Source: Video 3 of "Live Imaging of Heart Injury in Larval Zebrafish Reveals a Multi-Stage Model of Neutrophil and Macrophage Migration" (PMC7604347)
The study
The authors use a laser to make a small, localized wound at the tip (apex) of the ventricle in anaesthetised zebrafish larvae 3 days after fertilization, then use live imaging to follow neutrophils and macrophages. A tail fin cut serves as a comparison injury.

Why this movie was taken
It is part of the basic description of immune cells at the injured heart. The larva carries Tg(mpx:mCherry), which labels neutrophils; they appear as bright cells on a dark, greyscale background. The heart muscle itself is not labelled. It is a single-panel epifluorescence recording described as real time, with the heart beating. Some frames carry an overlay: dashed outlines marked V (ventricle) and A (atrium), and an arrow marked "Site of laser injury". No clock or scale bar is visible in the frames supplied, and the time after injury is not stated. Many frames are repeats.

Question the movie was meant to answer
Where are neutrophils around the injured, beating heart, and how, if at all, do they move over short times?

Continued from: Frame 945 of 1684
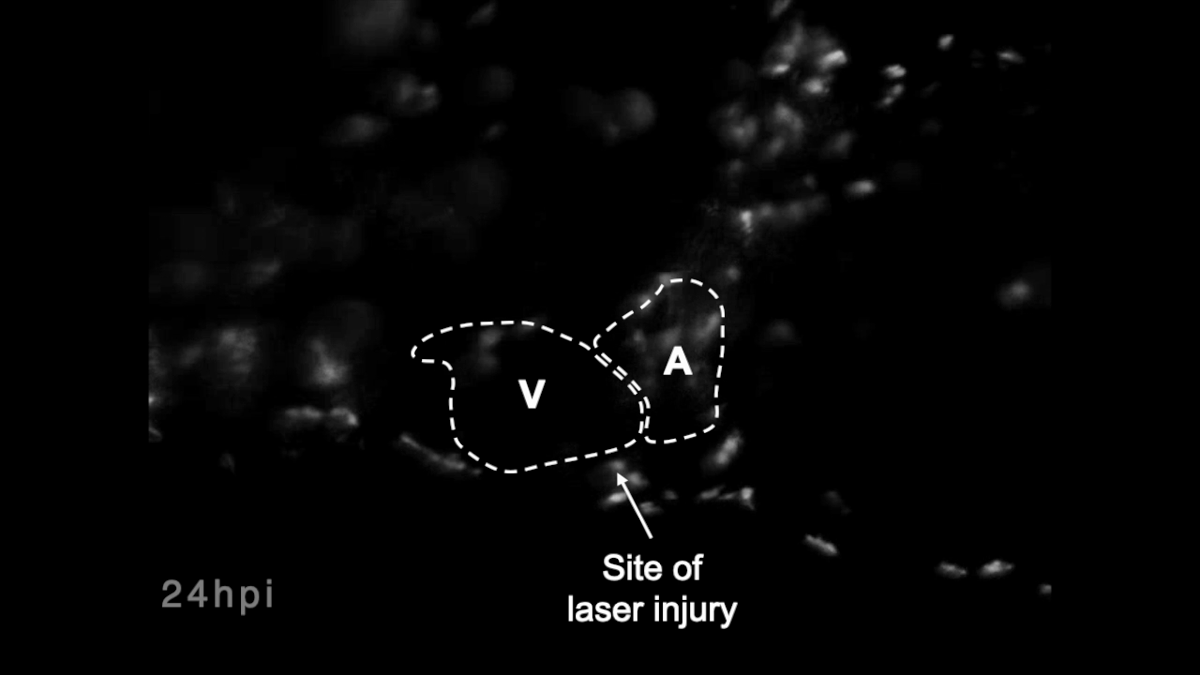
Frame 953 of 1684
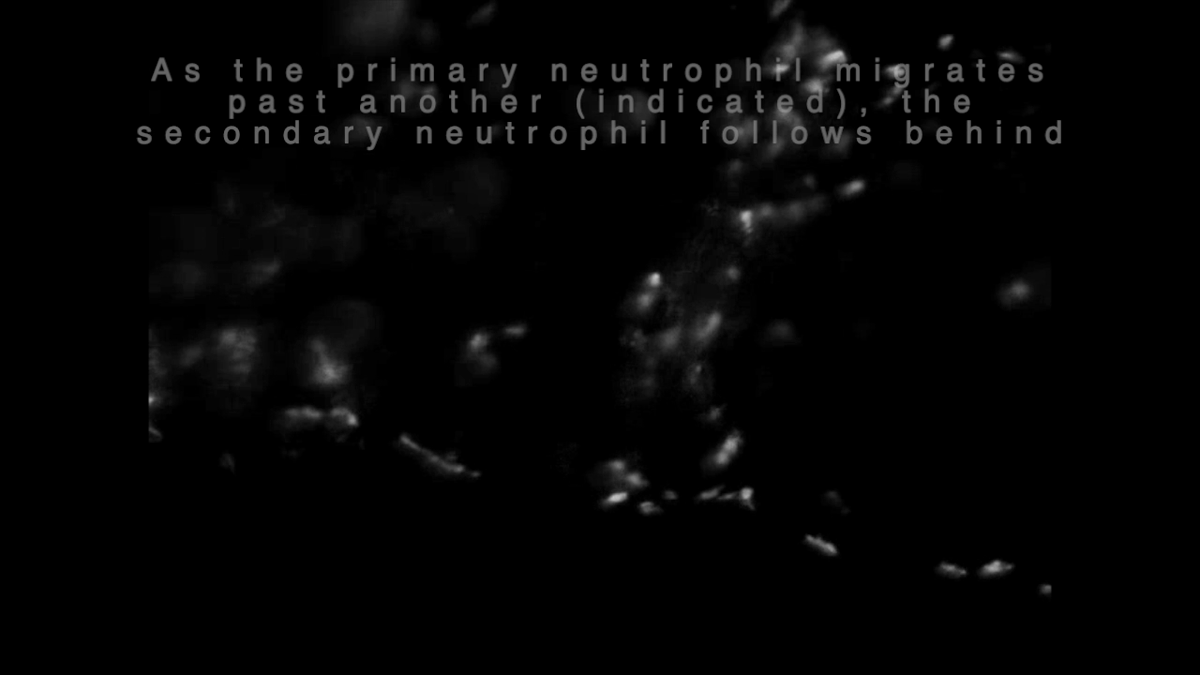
The two neutrophils now lie one behind the other on or beside the dorsal ventricle: a compact cell above the long-standing dim one, and a short, elongated cell behind it on the margin toward the atrium. They are the pair that met beside the junction, and both come forward together here as the heart beats, sharpening as the overlaid outline clears.

The authors say a primary neutrophil migrates past another, which then follows behind. The meeting fits that description, with the cell that passed the wound as the likely primary and the cell that waited at the junction as the secondary, although their overlap hides the moment of passing. In other wounds, neutrophils can recruit each other through signals such as leukotriene B4, but in zebrafish its synthesis is favoured in cells clustered at the wound core rather than in single migrating cells (PMC7372224). A signal should make the follower keep the leader's route over many beats; so should a shared current. The wound-side mpx:mCherry neutrophils stay unchanged.

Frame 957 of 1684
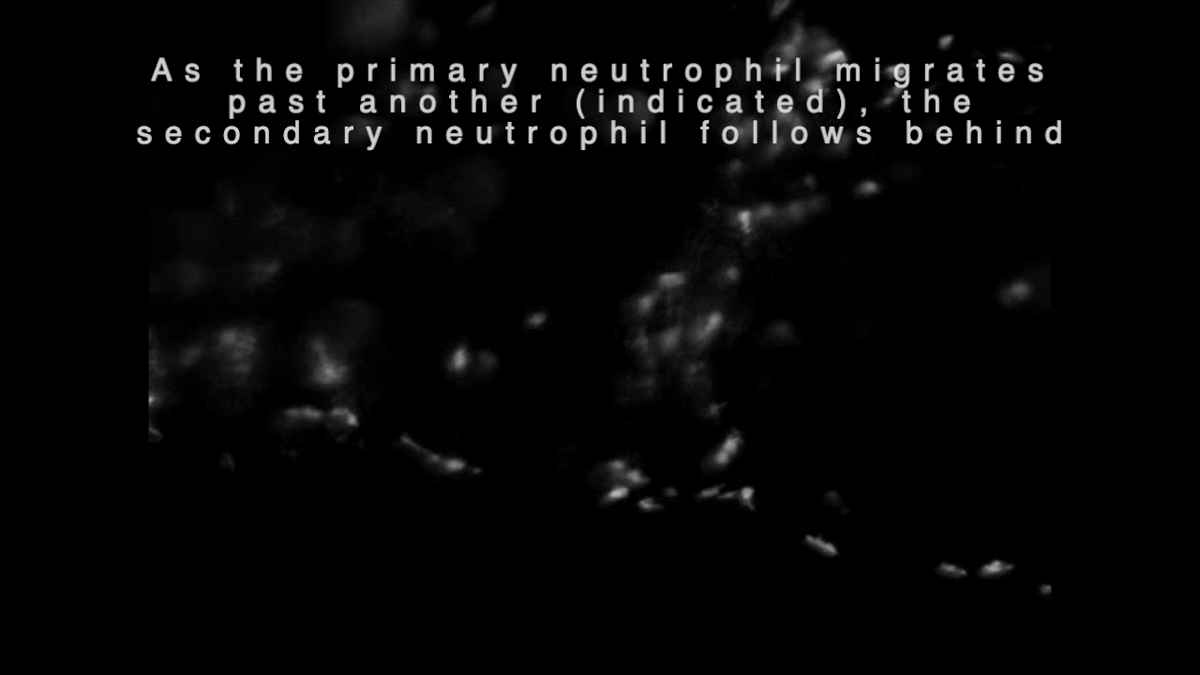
The heartbeat swings the two cells on the dorsal ventricle apart. The compact mpx:mCherry cell moves toward the outflow end and now lies just beyond the long-standing dim cell, while the short, elongated cell dims and then reappears rounded, nearer the atrium. Similar swings separated and rejoined this pair on each beat while they were beside the junction, so this change alone does not show passing or following.

Their opposite directions argue against one push moving both the same way; a filling ventricle could spread cells on its surface apart. The neutrophil at the atrium's dorsal edge smears again, as it does with the beat, and the elongated ventral cell gains the bright end it has shown on earlier beats, probably as the ventricle nudges it into focus. So many cells changing together within four frames is the signature of one heartbeat, much faster than crawling. The wound-side group gains no clear newcomer.

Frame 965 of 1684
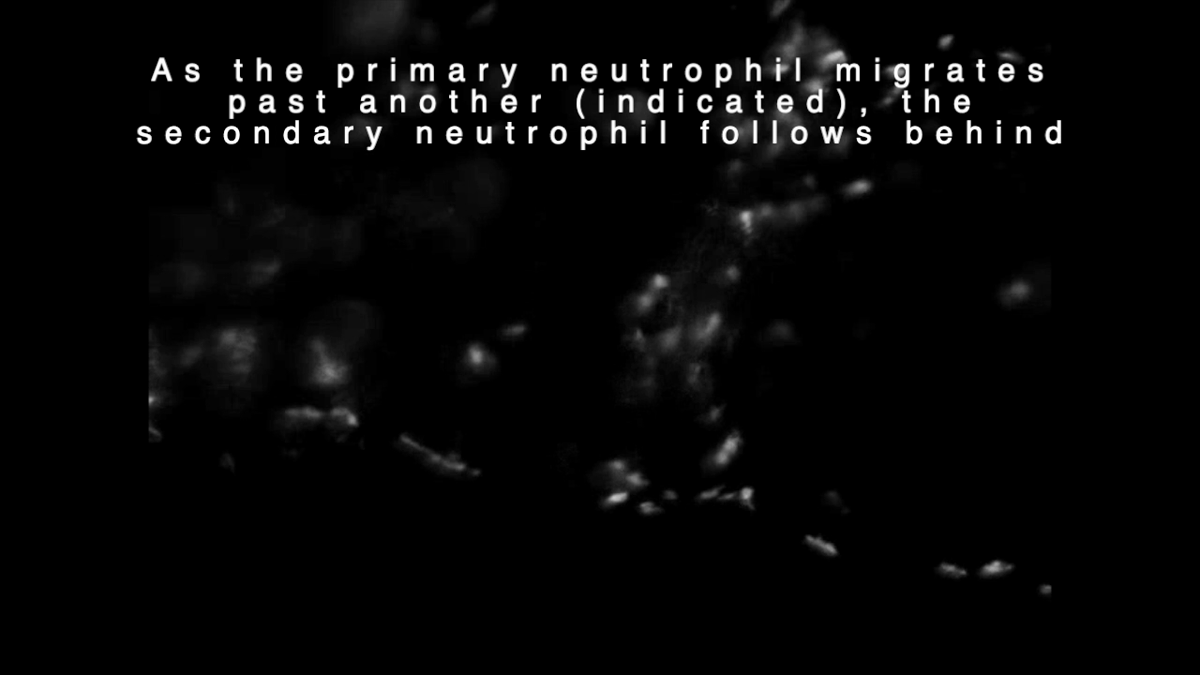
The beating ventricle probably drew its two surface neutrophils back together, undoing the separation I described last. The compact mpx:mCherry cell returns toward the atrium until it overlaps the long-standing dim cell, while the rounded cell fades, elongates and shifts toward the outflow end. They converge from opposite sides, as cells on a shrinking surface should, and nearly restore the earlier arrangement, so the last separation was a beat-driven excursion.

Other changes reverse too: the atrium's edge neutrophil goes from smeared to compact, slightly after the ventricular cells start moving, and the bright end of the elongated ventral cell fades, confirming that the beat produced it.

One swing neither supports nor excludes slower net travel. Both cells are already well forward of the junction where they met, so the useful comparison is their resting position over many beats; chemotactic following and a shared current would both move it the same way. The wound-side neutrophils remain in place.

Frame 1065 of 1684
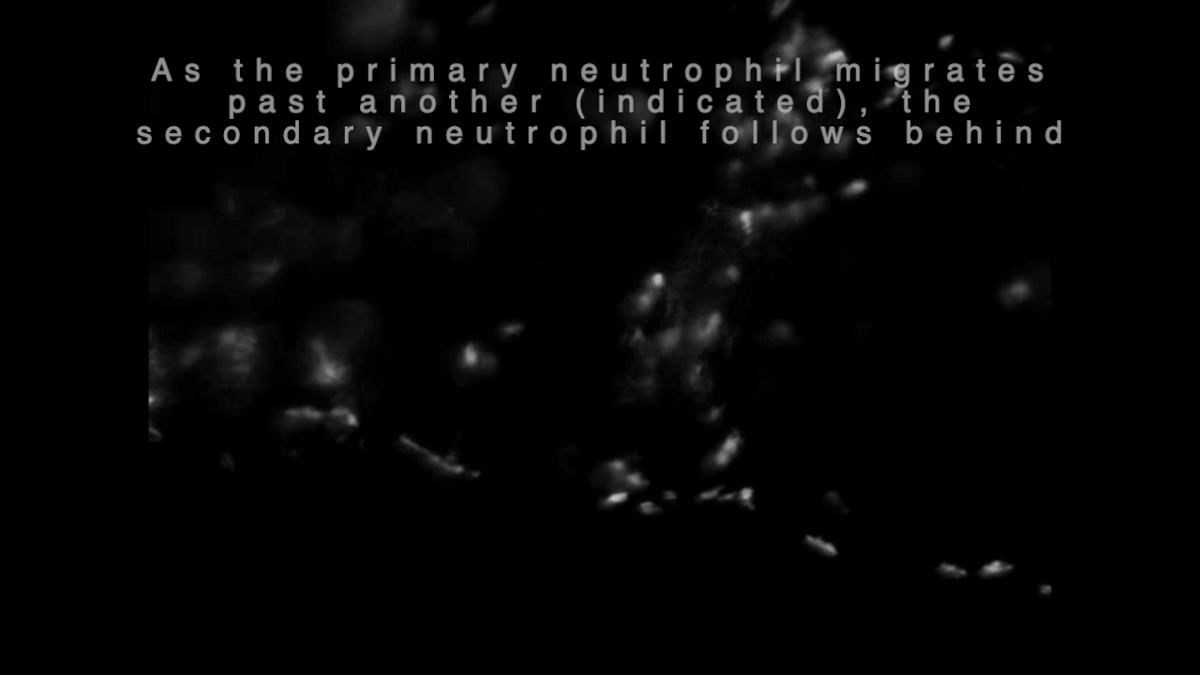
The two neutrophils on the dorsal ventricle shift slightly together toward the outflow end, by less than a cell width, and then everything holds still on a held image for the caption. The arrowhead marks the short, elongated cell nearer the atrium as the one being passed, so the compact mpx:mCherry cell just ahead is the authors' primary. The dim cell now shows just behind the compact one.

This fits the earlier paths. The neutrophil first indicated on the ventral margin went past the wound and up the atrioventricular border, while the marked cell took that border ahead of it, waited at the junction and was caught there. The primary has therefore probably gone more than halfway around the ventricle, with short uncertainties at the wound and where the cells overlapped.

A shared shift this small fits ventricular wall motion as well as travel. If the marked cell now follows, it should take the same route over many beats. The wound-side neutrophils stay put.

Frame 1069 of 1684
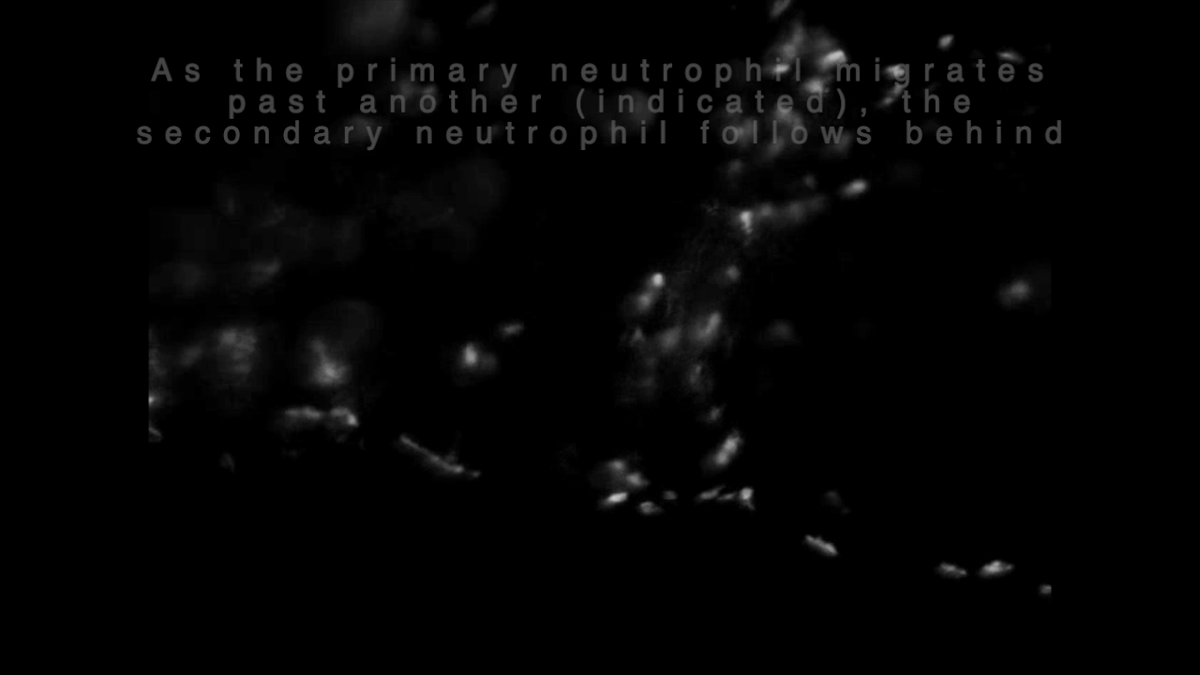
No neutrophil moves or changes shape over these four frames: the compact mpx:mCherry cell, the dim cell just behind it and the short, elongated cell nearer the atrium keep the same spacing, and even the neutrophil at the atrium's dorsal edge, which usually smears with the beat, stays unchanged. Only the caption fades, so this is almost certainly the same held image rather than a paused heart or neutrophils that have stopped crawling.

The interval therefore neither supports nor weakens the claim that the second neutrophil follows the first. The pair's present spacing is a useful starting point: a follower responding to a signal from the leader should advance along the leader's path and stay there, whereas cells carried by the ventricular wall should return to about this arrangement at the same phase of each beat.

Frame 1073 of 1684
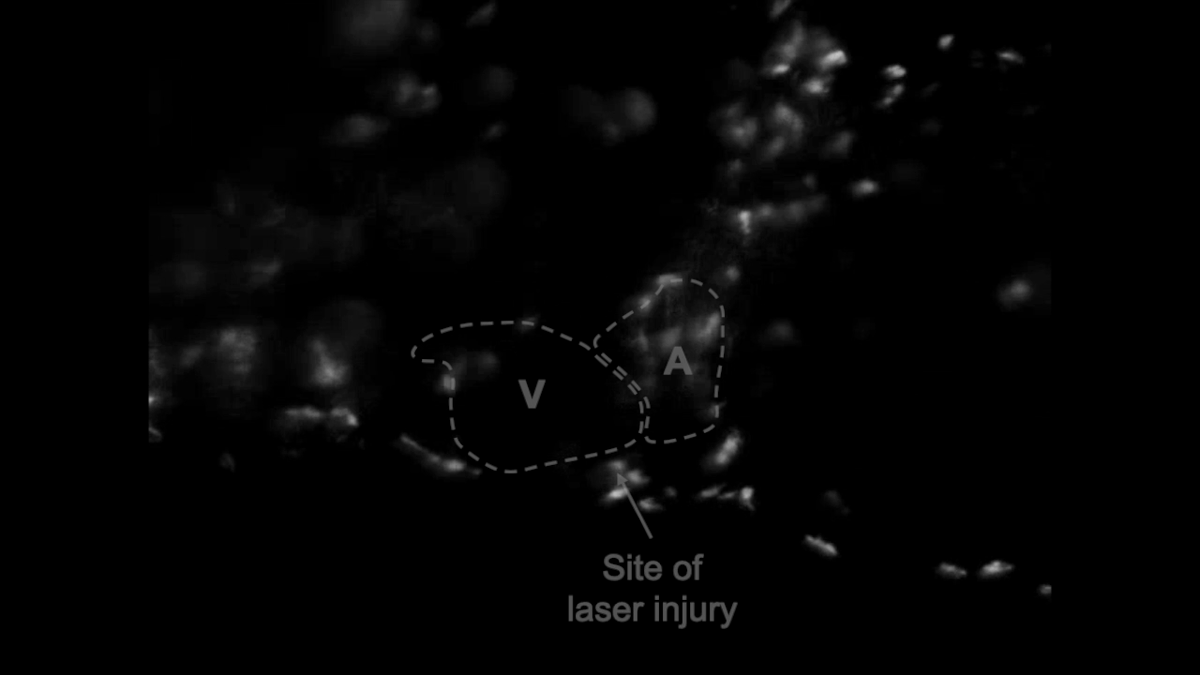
The heart is beating again, and the ventricle is probably filling and spreading its two surface neutrophils apart. The compact mpx:mCherry cell leaves the dim cell and appears at the front edge of the ventricle, just below the outflow projection, while the short, elongated cell fades and shifts slightly the other way, toward the atrium. The neutrophil at the atrium's dorsal edge smears at the same time. That pairing, seen in an earlier separation too, fits one beat phase, perhaps the atrium contracting as it fills the ventricle.

The supposed follower is not following yet: the gap widens, and both jumps are too abrupt for crawling in real time. The compact cell's larger excursion could include some forward migration, but only its position at the same phase of later beats can show that. The dim cell barely moves, so it probably lies in tissue less coupled to the wall. The wound-side group gains no clear newcomer.

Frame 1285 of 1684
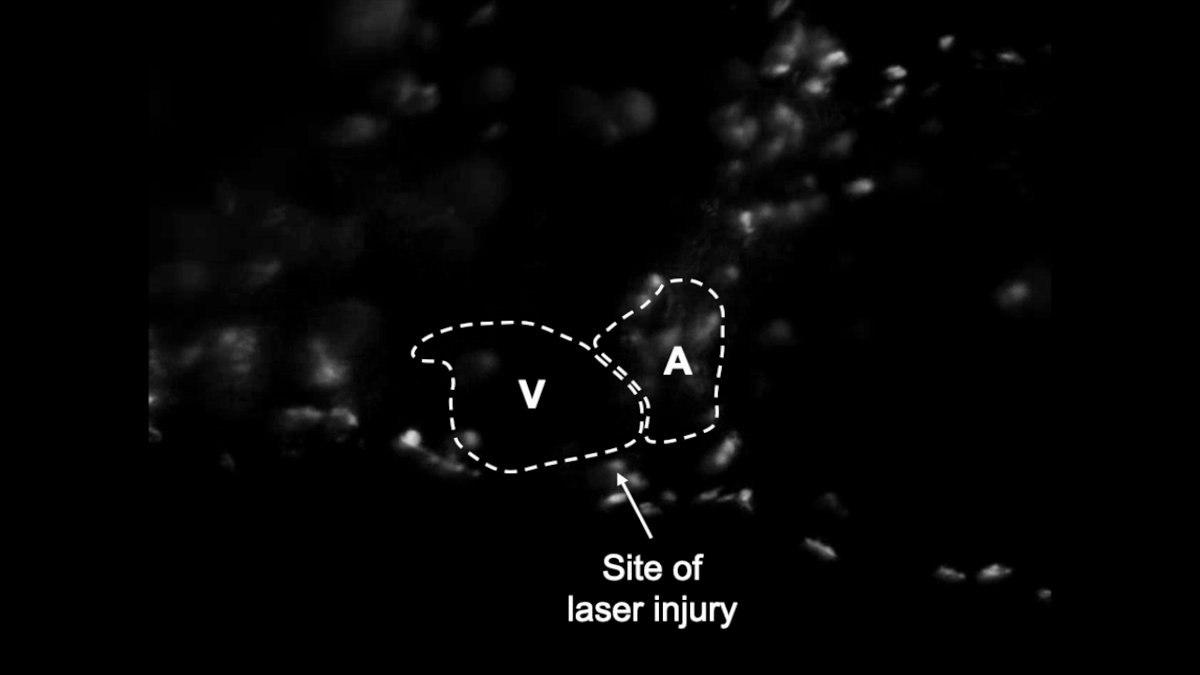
Both neutrophils make net progress around the ventricle, and the second does follow the first. The compact mpx:mCherry cell rounds the front edge below the outflow tract, reaches the elongated ventral cell, slides along it and comes out on the ventral margin, facing the wound. The second moves forward along the dorsal margin, rounds the same edge, and ends beside the elongated cell, where the first was earlier. Every beat swings and smears both, but their resting positions advance by nearly a cell width per beat.

The primary is now back where the indicated neutrophil started, after about seventy beats in all, so it has very probably completed a lap. If the heart beats about twice a second, that took little more than half a minute, far too fast for crawling.

The follower reaches the same points roughly six to eight beats later, so chemical attraction is not required: a beat-driven pericardial current could sweep both along one path. In zebrafish, free proepicardial cell clusters also move within the pericardial space (PMC4048602). The elongated cell stays anchored, and the wound cluster gains no clear newcomer.

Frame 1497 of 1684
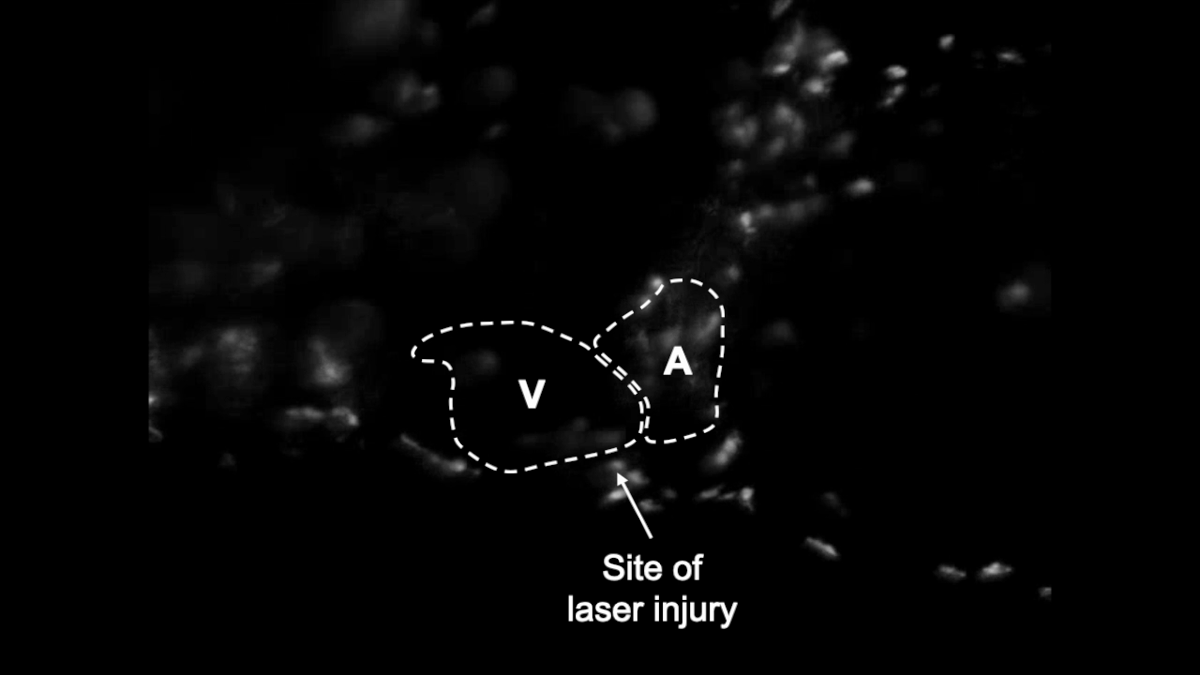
The two neutrophils carry on around the ventricle along its ventral side toward the wound, the follower still behind the primary. The follower slides along the anchored elongated cell and leaves it, and both mpx:mCherry cells then travel over the ventral ventricle, the primary dimmer and nearer the wound. Each beat smears them together toward the wound and returns them almost to the same places, while their resting positions advance by about half a cell width per beat. The faint blur at the end, near the wound, looks like another of these swings, because both cells change at once.

Shared smearing with slow net drift fits cells swept by the beating wall and pericardial fluid better than chemotactic following, which would be far slower. The primary is retracing the margin the indicated neutrophil used at the start, in the same direction, which supports a repeated circuit. The wound cluster gains no clear newcomer, so coming near the injury has not yet meant stopping there.

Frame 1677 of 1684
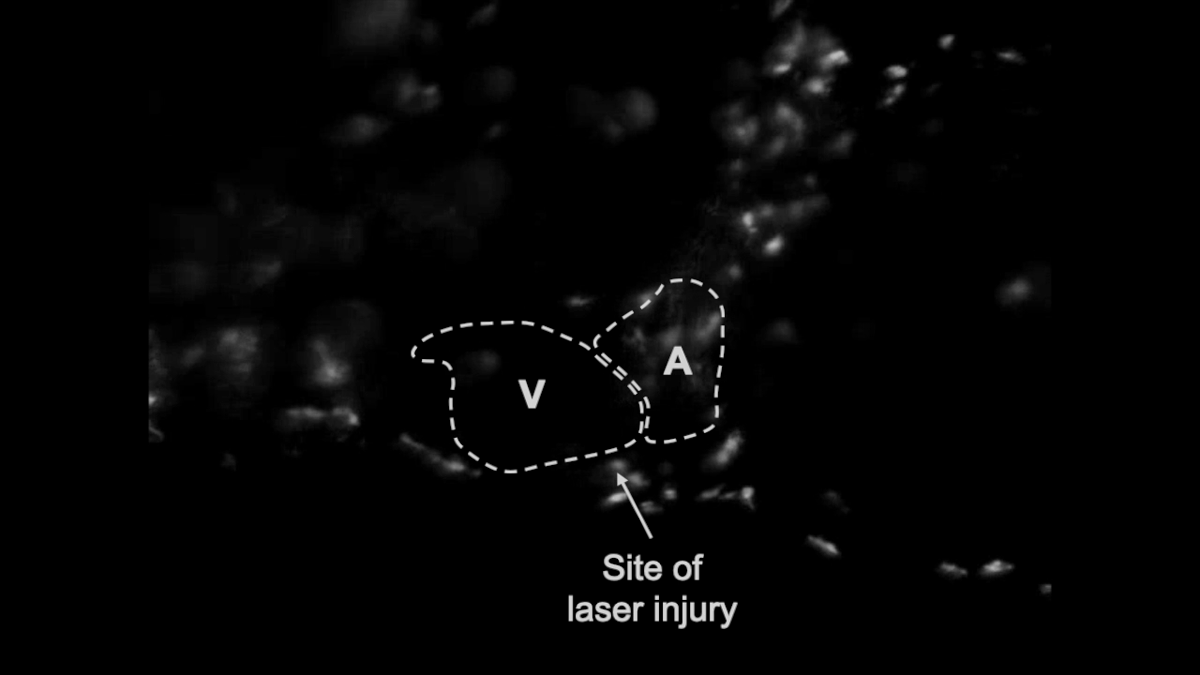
The primary, then the follower, reach the wound again and start to pass it. The primary dims beside the wound-side cells about seventy beats after its first visit, and a faint mpx:mCherry spot then lies between them and the atrium. The follower still swings over the ventral ventricle, settles briefly on the margin beside the wound, then dims into the same gap. That is the place where the primary slipped through on its first lap, so neither cell clearly joins the wound cluster; lasting recruitment remains unproven.

A third neutrophil sets off. The cell long held at the atrium's dorsal edge detaches and moves stepwise to just above the dorsal ventricle, about half a cell width per beat, thinning as it goes, while a dimmer neighbour stays at the edge. It cannot be the primary, which was then on the ventral side.

Dorsal to the atrium, the cell beyond the elongated group swings on and off it with each beat, and its resting place drifts until it emerges nearer the atrium. That rhythm points to venous or tissue pulsation rather than crawling.

